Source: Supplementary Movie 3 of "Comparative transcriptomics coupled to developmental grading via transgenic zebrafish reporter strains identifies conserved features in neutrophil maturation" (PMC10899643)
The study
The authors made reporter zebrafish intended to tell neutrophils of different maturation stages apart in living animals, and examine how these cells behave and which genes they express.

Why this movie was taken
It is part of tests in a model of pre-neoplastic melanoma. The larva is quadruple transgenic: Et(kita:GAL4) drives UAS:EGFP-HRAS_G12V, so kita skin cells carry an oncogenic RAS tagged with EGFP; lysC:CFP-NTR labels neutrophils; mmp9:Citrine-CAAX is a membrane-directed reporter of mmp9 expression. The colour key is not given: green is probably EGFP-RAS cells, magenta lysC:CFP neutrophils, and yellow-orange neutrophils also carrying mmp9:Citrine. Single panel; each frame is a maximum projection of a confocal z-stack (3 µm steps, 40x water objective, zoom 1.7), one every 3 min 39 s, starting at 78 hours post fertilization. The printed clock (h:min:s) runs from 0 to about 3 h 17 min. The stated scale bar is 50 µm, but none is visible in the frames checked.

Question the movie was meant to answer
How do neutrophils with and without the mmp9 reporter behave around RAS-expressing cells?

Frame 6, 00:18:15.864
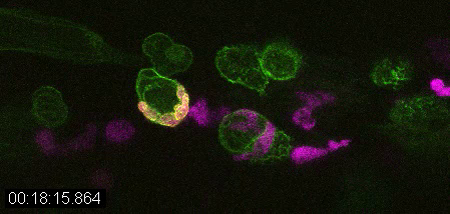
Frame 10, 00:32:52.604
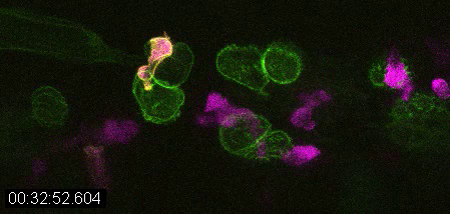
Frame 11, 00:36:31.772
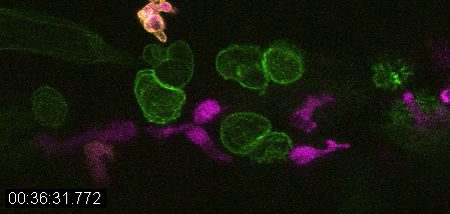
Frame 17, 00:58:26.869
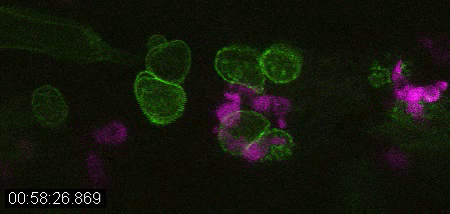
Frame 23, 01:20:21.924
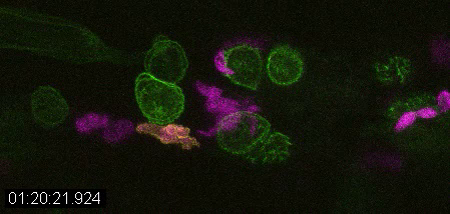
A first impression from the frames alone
Lasting bud on a RAS cell first appears as the mmp9-positive neutrophil crosses it. Seen: the cell is a single round profile at frames 1-4. As the mmp9-positive arm crosses it at frame 5 it becomes two-lobed, and at frame 6 it has two lobes with no neutrophil over it. By frames 8-11 one lobe is a small rounded bud, which persists to frame 55, now nearer the top of the cell. Other dents made by neutrophils recover within a few frames. Ordinary actin-driven blebs usually retract within minutes, so three hours is long. Inference: squeezing may have pinched out a stable membrane lobe or nearly detached fragment, or uncovered a small neighbour. A stalled nibbling event is possible but not shown.

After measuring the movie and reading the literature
One RAS cell buds as neutrophils cross it
One round RAS-expressing skin cell in a fish larva split into lobes as neutrophils crawled over it and kept a small bud for over two hours, but four neighbouring cells also crossed by neutrophils kept none, so the cause is untested.

Neutrophils in this larva crawl tightly over round skin cells that express oncogenic RAS. The first reader saw one such cell gain a lasting bud as an mmp9-reporter-positive neutrophil crossed it. Cause cannot be tested here: there is no z-stack, nuclear label or neutrophil-free control. The event is one cell in five scored.

The shape change is real. The cell is a smooth disc at frames 1-2, two-lobed beneath the neutrophil at frame 5, and still two-lobed at frame 6 when nothing covers it. A bud sits on its upper left until the end. Repeated frames and changing background do not explain it.

The history is less simple than stated. A low-Citrine neutrophil already covers the cell at frame 3, and the border is angular at frame 4. The left lobe of frames 8-11 enlarges; then a mainly magenta neutrophil crosses at frames 12-13. Two small lobes follow. One flattens into the body by frames 15-17, and the other becomes the bud seen from 0:51 to 3:17. Another low-Citrine neutrophil crosses at frames 18-20. The lasting bud cannot be assigned to the mmp9-positive cell.

Outline area stays near constant at first (1526 px at frame 2, 1562 at frame 6, 1519 at frame 11), which favours one cell being redistributed over a hidden neighbour being uncovered. It later drifts between about 1300 and 1690 px, so this supports only the first division.

Counting weakens the causal claim. The target had six runs of neutrophil coverage. Four other cells had 19 runs, 18 of them followable, and no lasting bud was seen in the frames viewed. The lower neighbour was covered on 19 frames against 11 for the target. One upper-right cell shows a separate vesicle at frames 35-41 and is whole again by frame 43, with no neutrophil on it. In Movie 2, contact leaves no bud. Indentation by neutrophils remains my preferred explanation for the first lobes, at about even odds; intrinsic blebbing is a serious rival.

The paper shows tethers and spreading and counts interactions, but does not discuss RAS-cell shape in the passages read; Supplementary Fig. 2 adds only flow cytometry. Feng and colleagues (PMC3001901) saw neutrophils nibble the same kind of cell. What remains new is a single retained bud. The original z-stack, and bud counts with and without neutrophils, would decide it.

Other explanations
Intrinsic blebbing or early fragmentation of a RAS cell (about 33%): 1 of the other 4 scored cells, the upper-right one, tapers at frames 31-33, has a separate small vesicle at frames 35-41 and is one profile by frames 43-45. No neutrophil pixel is inside its circle then (nearest 9-25 px), though it was touched at frames 21-22. For: lobes can form without an overlying neutrophil. Against: the target's first lobes match the arm in place and time. Unlabelled cells, such as macrophages, are untested in either cell.
Hidden small neighbour uncovered or moved (about 10%): a projection allows it, and the double contour at frame 1 shows structure in depth. Against: near-conserved area at frames 2-11 and absorption of one lobe. Not excluded for the final bud.
Detached fragment or stalled nibble (about 5%): no neck is resolvable with 3 µm steps in projection; no green piece is seen leaving with a neutrophil, but EGFP and Citrine overlap on display, so uptake by the Citrine+ cell cannot be judged.
Artefact (about 2%): no repeats or background change, the neighbour stays in place, and the bud lasts about 40 frames.

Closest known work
Nearest: PMC3001901 (Feng 2010; passages opened). Same: larval zebrafish V12RAS skin cells; neutrophils glide over them, stay often more than 2 h, draw out tethers of RAS-cell material, "break off small fragments" and "nibble" pieces. Differs: pieces are engulfed; no long-lived bud left behind in the passages read. What is left as new is only one bud, retained rather than eaten, on one cell.
PMC4221567 (passages opened): HRasV12 epidermal cells have dynamic protrusions; supports the intrinsic rival; not tied there to neutrophil crossing in the passages read.
Abstract only: PMC9536838, worm germ-cell lobes cannibalised by neighbours; PMC13364714, stable leader blebs of confined melanoma cells; PMC3365896, lymphocytes carrying macrophage-derived blebs.

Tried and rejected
A specific role for mmp9+ neutrophils was rejected: of the target's 6 coverage runs, 2 are almost wholly Citrine+ (frames 7, 10), 1 is mixed (frames 3-5) and 3 are mainly low-Citrine (frames 12-13, 18-20, 24). The claim that one bud persists from frame 8 was rejected. The claim that other dents simply recover is compatible with 0 lasting buds in 4 other scored cells, but dent recovery times were not measured. Two segmentations leaked and were discarded. The lower-right RAS cell, irregular throughout, the faint left cell and the two dim right cells were not scored. Literature searches on blebs, nibbling, squeezing and fragments did not find this exact event.

